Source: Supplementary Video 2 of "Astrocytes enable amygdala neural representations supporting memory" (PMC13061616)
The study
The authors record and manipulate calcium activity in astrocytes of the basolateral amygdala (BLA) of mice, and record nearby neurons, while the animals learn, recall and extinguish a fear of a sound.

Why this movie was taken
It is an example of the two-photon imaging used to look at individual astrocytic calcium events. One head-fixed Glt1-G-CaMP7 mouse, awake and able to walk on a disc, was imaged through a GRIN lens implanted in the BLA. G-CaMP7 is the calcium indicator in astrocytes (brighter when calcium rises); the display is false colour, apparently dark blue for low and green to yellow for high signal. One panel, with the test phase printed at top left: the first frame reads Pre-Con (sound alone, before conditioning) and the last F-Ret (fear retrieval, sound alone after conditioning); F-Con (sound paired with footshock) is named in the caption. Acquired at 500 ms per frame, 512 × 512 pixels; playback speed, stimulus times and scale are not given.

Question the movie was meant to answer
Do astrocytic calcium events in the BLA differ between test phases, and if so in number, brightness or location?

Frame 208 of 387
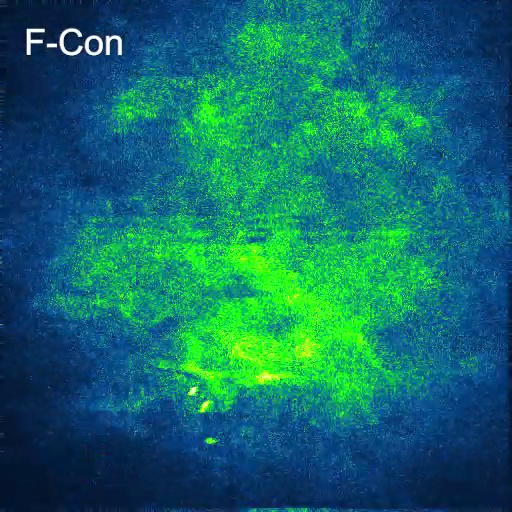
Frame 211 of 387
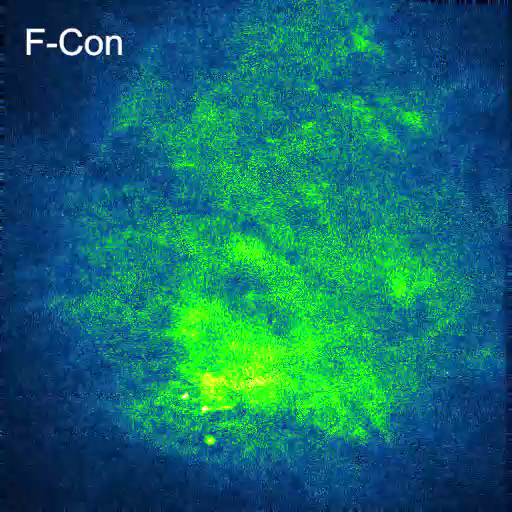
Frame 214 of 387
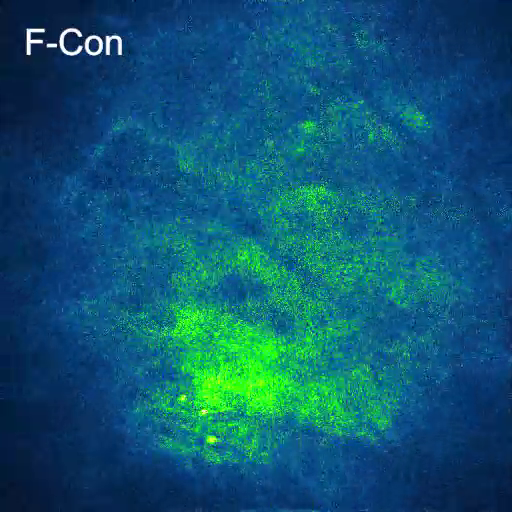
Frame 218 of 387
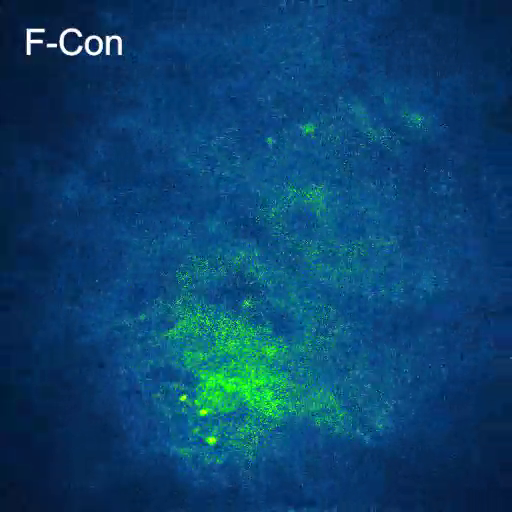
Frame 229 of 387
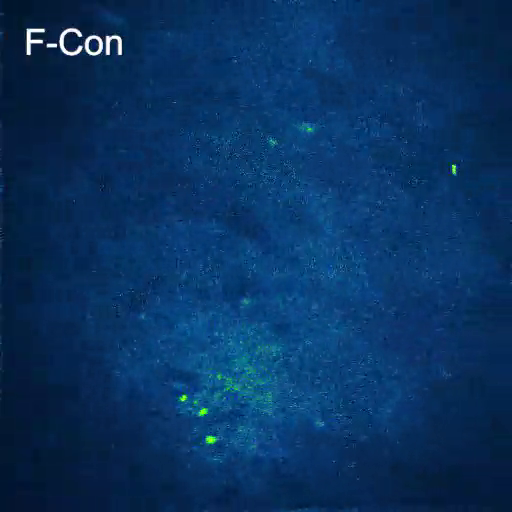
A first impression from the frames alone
The conditioned tone seems to recruit sites that also stood out in the shock response. Seen: at frame 211 local peaks lie in the main patch, just beyond the dark gap and in one flank. At frame 308, after allowing for a small shift of the field, the strongest signal lies in roughly the same three places, including small bright foci in the flank. The flank and beyond-gap sites are not clearly bright at rest, so unlike the main patch they are not simply bright at baseline. Inference: the tone may re-engage a subset of the territories driven by the shock, as expected if experience marks particular astrocytes or if they lie near the same inputs. High indicator level or good focus at those sites could give the same map.

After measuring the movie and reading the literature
Tone and shock light up the same spots
In one mouse, the amygdala astrocyte patches that responded most to a footshock also responded most to the learned tone later, but one of the three had already been the strongest responder during the tone before any shock, so the overlap alone does not show that the shock chose them.

The tests that would settle the cause cannot be run: there is one mouse, one trial per phase, no movement record, no unpaired control at this resolution and no expression map.

What is seen is clear. The learned tone lights up the main patch, the area beyond the dark gap and the flank, and all three (3 of 3) also stood out after the shock. Once the phases are registered, the fine-scale shock and retrieval maps correlate at 0.51-0.62, above any of about 1,090 displaced maps, and at 0.43-0.57 after removing resting brightness. Of the 17 strongest of 167 tiles, 13 are shared, against 1.7 by chance. Masking the three sites leaves 0.58, and quiet-period maps show little or nothing. Other areas strongly driven by the shock hardly respond to the tone, so the overlap is selective.

Whether experience picked these sites is less certain. During the Pre-Con tone, a day before any shock, the flank rises by 16.5 units and forms the strongest local peak, within a few pixels of its retrieval peak. This holds for 1 of 3 sites: the gap shows no excess and the main patch a marginal one. More widely, Pre-Con and retrieval share 7 of 17 top tiles, and Pre-Con predicts retrieval beyond shock and brightness even with the flank left out (partial 0.44).

Several measurements speak against a purely pre-existing map. Pre-Con and shock share only 4 of 17 tiles and are not positively linked once retrieval is considered. A threshold on one common map is not borne out; curvature is slight. The flank is flat before the shock in F-Con, when the tone was probably on. The Pre-Con rise begins about 8 s into the tone, and a weak version of the pattern precedes it, so arousal or spontaneous activity may be the cause. Some compact spots change contrast during events, although the field does not shift.

I therefore favour partly pre-existing responsiveness (about 50%) over selection by experience (25%) and indicator or focus (17%). The paper's photometry controls show that bulk tone responses need pairing, which concerns their size, not their place.

The paper classes events by tone responsivity across phases but, in the figures, table, summary and review passages examined, does not compare shock with later tone response. Dewa et al. describe recall-recruited amygdala astrocytes by Fos. What is new is modest: a spatial comparison in one field, with one site active before learning.

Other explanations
1. Experience selected these astrocytes. For: gap and most of main respond strongly only after the shock; shock-retrieval agreement (13 of 17 tiles) exceeds Pre-Con-retrieval (7 of 17) and holds at 0.66-0.67 with Pre-Con held constant; in bulk photometry, mice given shock without tone show no later tone response and mice given tone without shock only a small one (Extended Data Fig. 2). Against: flank precedes shock; Pre-Con event is weak and its map noisy (half-split 0.50 vs 0.70), so absence at the gap may be subthreshold; bulk controls concern size, not location. About 25%.
2. Indicator level, vignetting or focus. For: main is brightest at rest; resting brightness correlates with shock (0.52) and retrieval (0.47) response, and with retrieval inside the top shock quintile (0.41). Against: overlap survives regression, dF/F and spatial trend; flank and gap not outstanding at rest. Resting G-CaMP7 is not an expression map. About 17% as main cause.
3. Arousal or movement drive rather than the tone, acting through the same sites. Retrieval rises 1-1.5 s after its label, Pre-Con about 8 s after. Cannot be excluded, compatible with 1 and with the best explanation; no separate probability.
4. Optical movement artefact. For: torn frames 206-208; compact spots lose contrast at the shock, 31.0 vs 54.8 in one, and two of six fall in retrieval (29.4 to 23.7, 23.4 to 16.5) and one in Pre-Con (35.2 to 28.2). Against: residual shift <=0.1 px, slow decay, other spots stable. About 3%.
Remaining 5%: coincidence of smooth maps or an unconsidered cause.

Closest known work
Nearest: PMC13061616, the source (opened): same recordings, and subsets of events with increasing or sustained tone response after conditioning. New here: shock and later tone maps compared in space, and one site active before conditioning.
PMC12675280, Dewa et al. 2025 (opened in passages): amygdala astrocyte Fos ensembles at recall, placed near noradrenergic fibres and recall-engram neurons, with adrenoceptor upregulation. Same: spatially selected set at fear recall. Differs: Fos tagging, little astrocyte Fos at conditioning, in vivo calcium by bulk photometry.
PMC11002016 (opened in passages): heterogeneous single-astrocyte responses across arousal and exploration in cortex; no conditioning.
PMC8893713 and PMC10937396 (abstract only): spatially organised hippocampal astrocyte information; memory-linked transcription in BLA astrocytes.

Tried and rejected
Clipping: red still encodes values above green saturation. Repeated frames: only title cards. Misalignment: residuals small against the smoothing. Overlap carried by the three sites: still 0.58 without them. Smooth spatial trend: partial correlations survive a cubic surface. My own first version, a single common responsiveness map read through a threshold, was tested and not sustained in that simple form: little curvature, Pre-Con adds to shock in predicting retrieval, and Pre-Con and shock have no positive link beyond retrieval. Strong negative sliding correlations in Pre-Con (down to -0.47 at frame 86) are expected from decay of the event relative to the preceding window. Not resolved: tone versus arousal, exact colour scale, per-phase scaling, codec smoothing; shift-null p values are approximate, and the ROIs were placed after seeing the maps.

